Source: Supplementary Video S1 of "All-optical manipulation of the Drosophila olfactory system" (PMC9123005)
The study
The authors combine optogenetic stimulation with a blue laser and two-photon calcium imaging in the exposed brain of living adult Drosophila, to stimulate chosen parts of the olfactory system and record the neuronal activity.

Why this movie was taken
It records an antennal lobe, the first olfactory centre, which is made of spherical units called glomeruli, while one glomerulus is stimulated. The fly is a 5-day-old female. Olfactory receptor neurons express the light-gated channel ChR2-XXL (orco-GAL4); all neurons express the calcium sensor GCaMP6m (nSyb-LexA), brighter when calcium rises. Only the GCaMP signal is shown, in what appears to be a false-colour intensity scale (dark purple low, yellow high). A point-like 473 nm pulse (200 ms, under 0.03 mW) is given once; the blue light saturates the detector, which marks the stimulus in the video. Single panel, 128 × 128 pixels, imaged at 5 Hz; described as real time, no clock printed. The target is not labelled in the frames shown. Scale bar 20 µm.

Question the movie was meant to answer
How does activity across the antennal lobe compare before and after one glomerulus is stimulated with light?

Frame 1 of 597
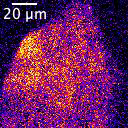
The antennal lobe has not yet been stimulated: no detector-saturating flash is present, and GCaMP6m glows moderately across the neuropil. Here the axons of olfactory receptor neurons sort by receptor type, each type converging on its own glomerulus. There they release acetylcholine onto projection neurons, which carry the signal to higher brain centres, while local neurons, many of them inhibitory, link glomeruli to one another. Because nSyb-LexA drives GCaMP in all neurons, each glomerulus's signal sums receptor terminals, projection neuron dendrites and local neuron branches.

ChR2-XXL sits only in Orco-positive receptor neurons, so the blue pulse should depolarise their terminals directly; any response elsewhere could come through local circuits, or from stray light or labelled axons passing through the spot. This channel closes very slowly, so even 200 ms of light could drive activity long afterwards.

A rounded region about 27 by 15 µm at the lobe's edge, probably one glomerulus, is brightest, with a weaker patch beside it, while the other glomerular borders are lost in photon noise. That brightness may reflect ongoing firing and raised calcium, or simply denser neurites, more sensor or a better focal position; one frame cannot separate these, nor show that this is the target.

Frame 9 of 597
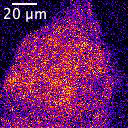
The brightest glomerulus at the lobe's edge falls silent within about a second and a half: half of its excess GCaMP6m signal is gone by 0.6 s, nearly all by 1.2 s, and by 1.6 s it is no brighter than its surroundings. The weaker patch beside it fades too, while the rest of the lobe shows no comparable drop. As the glomerulus dims, the lobe's margin there seems to draw inward by a few micrometres, because resting tissue at the edge is barely visible; the rest of the outline stays put.

Denser neurites or more sensor alone cannot explain a signal that disappears this fast. The movie probably opened on the tail of a calcium transient, with pumps, exchangers and buffers clearing calcium as GCaMP6m released it, a decay speed plausible for this sensor. No blue flash appears, so the source may be spontaneous firing, stray odour, or a response to the imaging laser starting, which could weakly open ChR2-XXL.

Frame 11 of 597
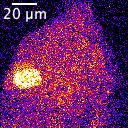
A second edge glomerulus fires strongly, about 24 µm along the lobe from the one that faded and where the weaker patch lay when the movie opened. Its GCaMP6m signal rises clearly within 0.2 s and by 0.4 s nears the top of the display range, hiding its true peak. The response fills a compact, sharply bordered domain about 23 by 18 µm, as expected if receptor axons of one type fire together and drive their projection neurons; GCaMP in all neurons cannot show who leads.

A fainter rim on one side also brightens, perhaps a neighbouring glomerulus or out-of-focus signal, but the first glomerulus stays at rest and the rest of the lobe shows no clear rise. Any lateral excitation is therefore weak here, and inhibition could go unseen.

This is unlikely to be the blue pulse, whose light should saturate the detector beyond one glomerulus. It starts about 1.8 s into the recording, too late to be a simple response to the imaging laser starting. A burst arising spontaneously or from odour fits better, and it need not share a cause with the earlier fading signal.

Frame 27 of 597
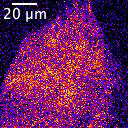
The bursting glomerulus falls quiet, as its neurons stop or sharply slow their firing and clear the calcium that built up. Its GCaMP6m signal stays near the top of the display range for about 0.6 s after the previous frame, is clearly lower by 1 s, and only slightly above its neighbours by about 2 s. The early plateau may be continued firing, or a falling signal hidden by the display limit; the later fade mixes calcium removal with the sensor's own unbinding.

The brief burst strengthens the case against the blue pulse: ChR2-XXL closes very slowly, so opened channels would probably drive longer activity, although adaptation or inhibition could shorten it. No second burst of this glomerulus appears in these 3.2 s, so one event cannot establish a rhythm.

The brightened rim fades too, and the glomerulus that was bright at the start stays quiet. The others show no clear delayed response, so any spread through local neurons remains too weak to see here.

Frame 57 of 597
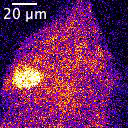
The same glomerulus keeps bursting: its neurons drive three more strong calcium rises, about 1, 3.2 and 6 s after the last frame, the last bringing its GCaMP6m signal to the top of the display range now. Each climbs within 0.2–0.4 s, loses half its height in another 0.6–1 s and returns close to rest before the next.

The four bursts so far start 4.4, 2.2 and 2.8 s apart and reach similar heights. This suggests irregular recurrence of a fairly uniform event rather than a fixed clock, perhaps a burst that ends itself and then needs a variable recovery time. No flash appears in any scan, so light pulses are not driving them.

Shared spontaneous firing, or fluctuating odour on one receptor type, remains likely. Brain movement shifting focus is not, since other glomeruli show no matching change and the lobe's outline holds steady, which also argues against broad imaging-laser activation of ChR2-XXL.

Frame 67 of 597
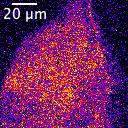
The active glomerulus shuts its burst off again and returns to rest within about 1.5 s. Its GCaMP6m signal is already falling at 0.4 s, much weaker at 0.6 s, only slightly above its neighbours at 1 s and indistinguishable from them by about 1.4–2 s. Firing therefore probably stopped or dropped sharply around the last frame, leaving calcium clearance and sensor unbinding to set the fade.

The tail resembles those of the three earlier bursts, so clearance seems to take about the same time on each occasion. The first burst stayed above half its height for about 1.4 s and the last two for only 0.8–1 s, which more likely reflects longer firing than slower removal, though the display limit still hides true peaks. Burst length, and not only spacing, would then vary, as expected from fluctuating input or spontaneous activity.

The other glomeruli show no clear rebound or delayed rise, and no detector-saturating flash appears, so this looks like pre-stimulus activity against which the pulse must be judged.

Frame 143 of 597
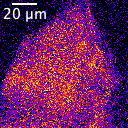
The same glomerulus bursts five more times, so its intermittent activity persists well beyond the opening seconds. Strong GCaMP6m rises begin about 0.4, 3.2, 6.2, 10.2 and 13.4 s after the last frame. Each fills the same compact territory, reaches a similar height and is about half gone 0.6–0.8 s after its peak, and the glomerulus is near its neighbours' level now.

Starts are 2.4–4.0 s apart, a loose rhythm rather than a clock. Similar heights with variable gaps suggest an event that ends itself and recurs once its neurons have recovered; randomly fluctuating odour would more readily give varied sizes, though the display limit compresses such differences.

Other glomeruli again show no matching rise, pointing to drive confined to one receptor type and its partners. The lobe stays in place, so focus shifts do not explain the pulses. No detector-saturating flash is visible, and the repeated return to rest argues against lasting ChR2-XXL drive, so this is probably still pre-stimulus activity.

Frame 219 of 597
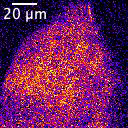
The same glomerulus fires seven more bursts, now often closer together, and they look stereotyped rather than graded. GCaMP6m rises begin about 0.8, 3.0, 4.8, 6.4, 9.8, 11.2 and 13.2 s after the last frame, with similar peaks across the same compact territory. Intermediate brightness between them is simply the rise or fall of a burst.

Gaps range from 1.4 to 3.4 s. When they are short, the next burst starts before calcium has fully cleared, so the signal does not reach rest; after the last burst it does, and it is low now. Variable gaps with similar heights fit a unit that recovers and is triggered again, by its own receptor neurons or by local feedback; the movie cannot say which.

The other edge units and the deeper neuropil show no rise locked to these bursts, even when they are averaged together, which fits drive confined to one glomerulus. No detector-saturating flash appears, and the returns to rest give no sign of lasting ChR2-XXL drive.

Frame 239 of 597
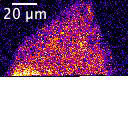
The blue pulse arrives now, opening ChR2-XXL in the receptor neuron terminals it reaches, but the active glomerulus was already bursting. It fired strongly 1.4 s after the last frame, was fading at 2.0 s and was near rest by 2.6–3.4 s. Now its visible upper part is bright again, about 2.8 s after its previous burst began, an ordinary gap for this unit.

The detector saturates partway through this frame, from beyond mid-line onward, as expected for light switching on during a line-by-line scan. The bright upper part was therefore recorded before the light, so this burst cannot be a response to it, and everything before now was indeed pre-stimulus activity.

Saturation spans the rest of the frame, so it shows neither where the spot fell nor the immediate calcium response. The authors' video legend says that the targeted glomerulus is the one already oscillating, so this burster is the target. The channels should depolarise its terminals within milliseconds, and their slow closing could keep driving them afterwards. Its early signal will mix spontaneous and light-driven calcium; a plateau outlasting the usual decay of about 1.5 s, or faster bursting, would be more telling than brightness alone.

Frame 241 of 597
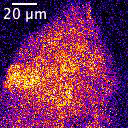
Activity now spreads beyond the bursting target: within about 0.2 s of the pulse ending, neighbouring tissue carries a clearly higher GCaMP6m signal. The detector was saturated for nearly one scan, roughly matching the 200 ms pulse. A small unit at the lobe's margin beside the burster, quiet before, is now about 60% above its earlier level, and the central neuropil is roughly 15–30% brighter. Dark surroundings are unchanged and some tissue hardly brightens, so lingering detector glare or a gain change is unlikely.

Blue light probably opened ChR2-XXL in receptor neuron terminals, admitting cations and, through depolarisation, calcium. Projection and local neurons could add to the signal. The breadth could come from scattered light, labelled axons crossing the spot, or lateral excitation; at 5 Hz their order is unresolved.

The burster itself stays only moderately bright, below the peaks of all its earlier bursts. Light has therefore not added to its burst in any obvious way. Transmitter depletion, inactivation of depolarised axons or local inhibition could have blunted it, or its peak may lie within the saturated scan.

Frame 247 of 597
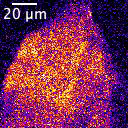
The target's burst and the wider light response now separate: the burster loses much of its GCaMP6m signal while the surrounding neuropil stays active. The burster is moderately bright for the first 0.4 s, clearly lower by 0.6–0.8 s and close to its now-raised neighbours at 1.2 s. That resembles its spontaneous decays, though it stops above its usual resting level. No light-driven plateau stands out even though it is the target, so adaptation or local inhibition may cut its firing short, or its neurons may sustain only bursts.

The central neuropil, by contrast, holds its raised signal throughout, longer than a 200 ms depolarisation alone would readily explain and as expected if slowly closing ChR2-XXL keeps receptor terminals active, probably with projection and local neurons adding calcium. The small marginal unit beside the burster also stays raised.

A larger unit along the edge next to the burster, the one bright when the movie opened, was near rest just after the pulse. It begins to brighten within 0.2 s and has about doubled now. This slower build-up suggests recruitment through local circuits or gradual calcium accumulation, and the rest of the lobe's outline is steady, so movement into focus is an unlikely cause.

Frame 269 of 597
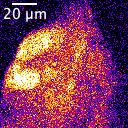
The target now bursts faster than at any time before the light, and the neighbouring edge units build up with it. Its GCaMP6m signal rises again 0.2, 1.2, 2.6 and 4.0 s after the last frame, so bursts start about 1–1.4 s apart; before the light the median gap was about 2.7 s. Between bursts its calcium no longer falls to rest. Slowly closing ChR2-XXL holding the receptor terminals partly depolarised would explain both the raised floor and the shorter recovery.

The outer unit beside it, the one that faded as the movie opened, stays active and climbs more slowly to a high level by now, nearly 6 s after the pulse. An inner unit further along the edge rises weakly at first, then sharply over the last second, so the two now look like one band. The small marginal unit fluctuates beside the burster. Such staggered recruitment could come from local circuits or from direct weak light on their terminals.

The central neuropil stays raised but grows no further, so the strongest activity is now in the edge glomeruli.

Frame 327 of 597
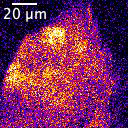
The target keeps a fast rhythm: it fires seven bursts in these 11.6 s, with starts first 1.0–1.4 s apart and then 1.8–2.0 s. The light has therefore left its neurons more excitable for at least 17 s, as slowly closing ChR2-XXL could do; in worm muscle a related slow variant relaxes over minutes [PMC5794093].

The neighbouring edge units now cycle too. The inner unit rises and dips about every 2 s; its GCaMP6m peaks roughly coincide with the burster's at first, but later it dips as the burster fires. The outer unit swings more slowly, peaking several times before sinking to a low level now, while the inner unit is strong. Lasting drive alone would give smooth signals, so burst-and-recovery within each glomerulus, or inhibition between them, probably shapes it. The margin looks notched where the outer unit has dimmed, as before the light, and the rest of the outline does not move.

The small marginal unit stays active while the burster's body is dim, so it is a separate glomerulus rather than blur. Central neuropil is weaker about 17 s after the pulse, but a deeper patch persists, so activity remains altered well beyond the light.

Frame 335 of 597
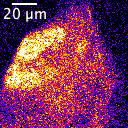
Three neighbouring edge units now fire in sequence about 19 s after the pulse. The original burster goes first, 2 s after its previous burst: its GCaMP6m signal is low at 0.2 s, near the top of the display range by 0.6 s, and fading at 1.4 s and now. As it fires, the inner unit further along the edge weakens until about 1 s. The outer unit between them begins to rise at 0.8 s and is strong by 1.4 s, when the inner unit has also recovered; now the two form a nearly continuous active band.

This order would fit the burster recruiting inhibitory local neurons that briefly quiet the inner unit, followed by release or delayed excitation of both. In the fly, local neurons can be inhibitory or excitatory [PMC6680330]. One sequence cannot establish that: the units may simply burst independently on residual ChR2-XXL drive. Their different timing does support separate units, and the outer unit's return shows its earlier loss was temporary. The notched margin fills in as this unit brightens while the rest of the outline stays fixed, so the change is activity rather than tissue moving into focus. Central neuropil shows no matching surge.

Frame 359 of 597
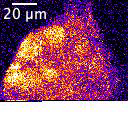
A second blue pulse now reaches the lobe, about 24 s after the first and while edge activity is still altered. The detector saturates late in this scan, so the glomeruli visible above were recorded before the light and cannot be responding to it. More than one pulse was therefore given, and later activity may reflect both, because slowly closing ChR2-XXL could let their effects add.

Before it, the target kept its faster rhythm, with bursts starting 1.2 and 3.2 s after the last frame, each about 2 s after the one before; the pulse lands as the second is fading. The inner unit dimmed during both bursts and recovered afterwards, as it did in the previous sequence, which supports brief inhibition of one glomerulus by the other, or at least two rhythms locked out of step. The outer unit sank from about 1.8 s to a low near 3.8 s and is rising again now, on a slower cycle of its own. A small interior patch beside the burster also flickers, probably another glomerulus or neurite cluster. Partly coupled bursting fits best.

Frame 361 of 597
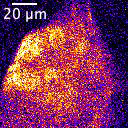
The second pulse repeats the lobe-wide rise only weakly. About 0.1–0.2 s after the light ends, the edge glomeruli carry the strongest GCaMP6m signal, as they did just before it, while the central neuropil is only about a tenth brighter than its already raised level; the first pulse raised it by 15–30%. The outer unit is slightly brighter and fuller, but it had been climbing before the light. The burster is about as bright as just before the light, partway down from its last burst, and the inner unit is a little weaker. These mixed changes suit activity already under way as well as light-driven activity.

A weaker early response is plausible if ChR2-XXL channels remain open or desensitised 24 s after the first pulse, or if receptor terminals are partly depleted of transmitter. Inhibition from local neurons, or light landing elsewhere, could also limit it. The inner unit's dip could be early inhibition, or simply its own burst fading.

Saturation again lasts most of one scan, consistent with another pulse of similar length. The first pulse's delayed edge build-up means later frames must judge this one.

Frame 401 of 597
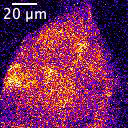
The target bursts like a metronome after the second pulse, while its edge neighbours surge and then subside over 8 s. Its GCaMP6m signal rises about 0.2, 2.2, 4.2 and 6.2 s after the last frame, four bursts 2.0 s apart, each reaching the top of the display range. That is the gap it already had before this pulse, so the light sustained the faster rhythm or left it unchanged, rather than speeding it further.

The outer unit peaks near 1 s, is dim by 4.2 s, returns more weakly at 5.4 s and then keeps falling. The inner unit follows a rhythm closer to the burster's, brightening within 0.2–0.8 s of three of its bursts. It no longer dips when the burster fires, which weakens steady inhibition between them; loosely coupled rhythms whose phase drifts fit better. Slowly closing ChR2-XXL alone would not predict the outer unit's quick decline, so depletion, desensitisation or inhibition probably limits it.

The small marginal unit stays raised beside the burster. The margin draws inward again as the outer unit dims, with no shift elsewhere. Central neuropil shows no matching surge, but small interior patches remain active.

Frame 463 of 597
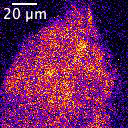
Activity following the pulses is waning along the lobe's edge, and by now, about 21 s after the second one, all edge units are near their neighbours' level. The outer unit dims to rest within about 2 s and does not return. ChR2-XXL closes slowly, so some channels are probably still open; depletion, adaptation or inhibition would then be holding activity down.

The burster slows rather than weakening: full GCaMP6m bursts start at 0.8, 3.0, 5.6 and 8.6 s, so its gaps lengthen from about 2.2 to 3.0 s, and it has been silent since. The inner unit fires briefly at 0.4, 2.6, 8.2 and 10.8 s. Three of these start 0.2–0.4 s before a burst of the target; it misses one burst and then fires once alone. Near-coincident firing with the inner unit leading does not fit inhibition by the burster and suggests shared input or excitatory coupling, loose enough to fail.

The marginal unit brightens with most of the target's bursts. The interior patch beside the burster fluctuates, and a separate deeper patch stays active throughout, so the earlier quiet pattern is not fully restored.

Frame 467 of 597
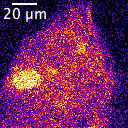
The original burster fires a full burst again, about 21 s after the second pulse and 4.2 s after its previous burst, so the waning along the edge was not a general exhaustion of the lobe. Its GCaMP6m signal rises moderately within 0.2 s, nears the top of the display range by 0.4 s, is brightest around 0.6 s and has eased slightly by now. It fills the same compact territory, about 23 by 17 µm, and climbs about as fast and as high as many bursts before any light, though not as high as those in the 20 s after each pulse.

Every scan here is free of a detector-saturating flash, so no third pulse triggered this. The intrinsic or odour-driven bursting seen at the start probably continues, though residual ChR2-XXL current could still help it reach threshold. The long gap and ordinary height suggest that the target's excitability is returning toward its earlier state.

The outer and inner units and the small marginal unit show no clear rise with it, and the surrounding neuropil does not change beyond noise. The interior patch beside the burster and the deeper one persist without a comparable surge, so coupling to the burster is weak or variable.

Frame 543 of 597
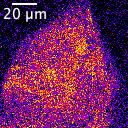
A third blue pulse reaches the lobe, again about 24 s after the last, so the stimulation is a regular series and each pulse probably acts on ChR2-XXL channels still partly open from earlier ones. It lands 0.6 s into a burst of the target. When the detector recovers, that burst has faded to near rest, slightly faster than usual, so the light adds nothing visible to it.

The target then bursts 1.2 s after the pulse, partially at 4.0 s and fully at 5.0 s, and about every 2 s up to 11 s before fading now. These gaps are shorter than the 4.2 s pause before this series, but they lie within the range seen before any light, and a burst had already broken that pause before the pulse, so a light effect is uncertain.

The small marginal unit fires on its own as well as with the burster: its GCaMP6m signal rises just before the pre-pulse burst, then with the first burst after the light, again alone 2 s after the pulse, and at 5 s. The outer and inner units stay silent throughout. Central neuropil rises by only a few per cent and the deeper patch persists, so neither the lobe-wide response nor the edge recruitment of the first pulse is repeated.

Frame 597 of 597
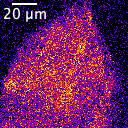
The original burster fires one more full burst, then stops, leaving the lobe in relative quiet about 23 s after the third pulse. Its GCaMP6m signal rises 1.4 s after the last frame, fills the familiar compact territory and is near rest by 3.6 s. It then stays flat for the remaining 7 s, making this the longest gap in the movie; no earlier pause between bursts exceeded about 4.4 s. Whatever drives the rhythm, spontaneous or odour-driven, has lapsed for the moment, even though some ChR2-XXL channels may still be open.

The small marginal unit brightens just before that burst and fires once more alone about 4 s in, then falls quiet too, which confirms that it can act independently. The outer and inner units remain silent. The interior patch beside the burster only flickers, and the separate deeper patch persists, perhaps weaker at the end.

Overall, only the first pulse was followed by a large lobe-wide rise and the recruitment of edge glomeruli from rest; the second and third raised the neuropil progressively less. Adaptation, transmitter depletion or inhibition probably limits later responses.

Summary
Receptor neuron axons of one type converge on one glomerulus and excite projection neurons, while local neurons link glomeruli. GCaMP6m is in all these cells, so the signal cannot be assigned to one class. The movie opens as one edge glomerulus fades. A second then bursts 17 times before any light, with starts 1.4–4.4 s apart (median 2.7 s), its calcium clearing in about 1.5 s while its neighbours stay silent. The authors' legend says the target is the one already oscillating. At about 47.6 s, during another burst, a blue pulse should have opened ChR2-XXL in receptor terminals. A small marginal unit and the central neuropil rose within a scan, the target's bursts sped up to about 1.0–1.8 s apart, and outer and inner edge units built up over seconds and then cycled. Further flashes came at about 71.6 and 96 s, although the background describes one pulse. Edge activity surged after the second and had waned by 92 s; the third recruited neither outer nor inner unit. The target's last burst came at about 110 s and the lobe was quiet at 119 s.

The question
The movie answers largely. Before the pulse, strong activity was confined to the target apart from the signal fading at the start (frames 9, 67, 219). After it, the neuropil rose by about 20–30% and stayed raised for seconds (frames 241, 247), the target burst about twice as often, and three quiet neighbours became active (frames 269, 327). The second and third pulses raised the neuropil by only about 10% and 3–8% (frames 361, 543), and activity had subsided by frame 597. The legend describes the neighbours' response as oscillatory and in phase. Here the inner unit matched the target's phase for about 12 s after the first pulse, ran opposite to it for the next 12 s, and later led it slightly; the outer unit cycled more slowly. Saturation hides the onset, a burst was already under way, and direct stimulation cannot be separated from circuit spread or scattered light. The lobe drifts by less than 1 µm, so sideways movement does not explain the changes.

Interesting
First, one glomerulus bursts before any light and stops at the end. This could be spontaneous firing or fluctuating odour acting on one receptor type; cultured projection neurons can make synchronous calcium transients without fast chemical transmission [PMC12062127]. The bursting is clear; its cause is unknown. Recording in clean air, then with the antennae removed or that receptor silenced, would separate these.

Second, light speeds the target's rhythm more clearly than it enlarges its immediate response: the burst under the first pulse looked weaker than usual. Slowly closing channels could shorten recovery between bursts. I am fairly sure of the faster rhythm, less of the weakened burst. Pulses timed to different phases, and a faster-closing channelrhodopsin, would test it.

Third, neighbours join after seconds and their phase drifts, and the response weakens with repetition at about 24 s intervals. Local excitation and inhibition, channel desensitisation or transmitter depletion could contribute. I am confident of the weakening, not of the mechanism. Blocking GABA receptors, pulsing flies lacking ChR2-XXL and restricting GCaMP to receptor or projection neurons would help.

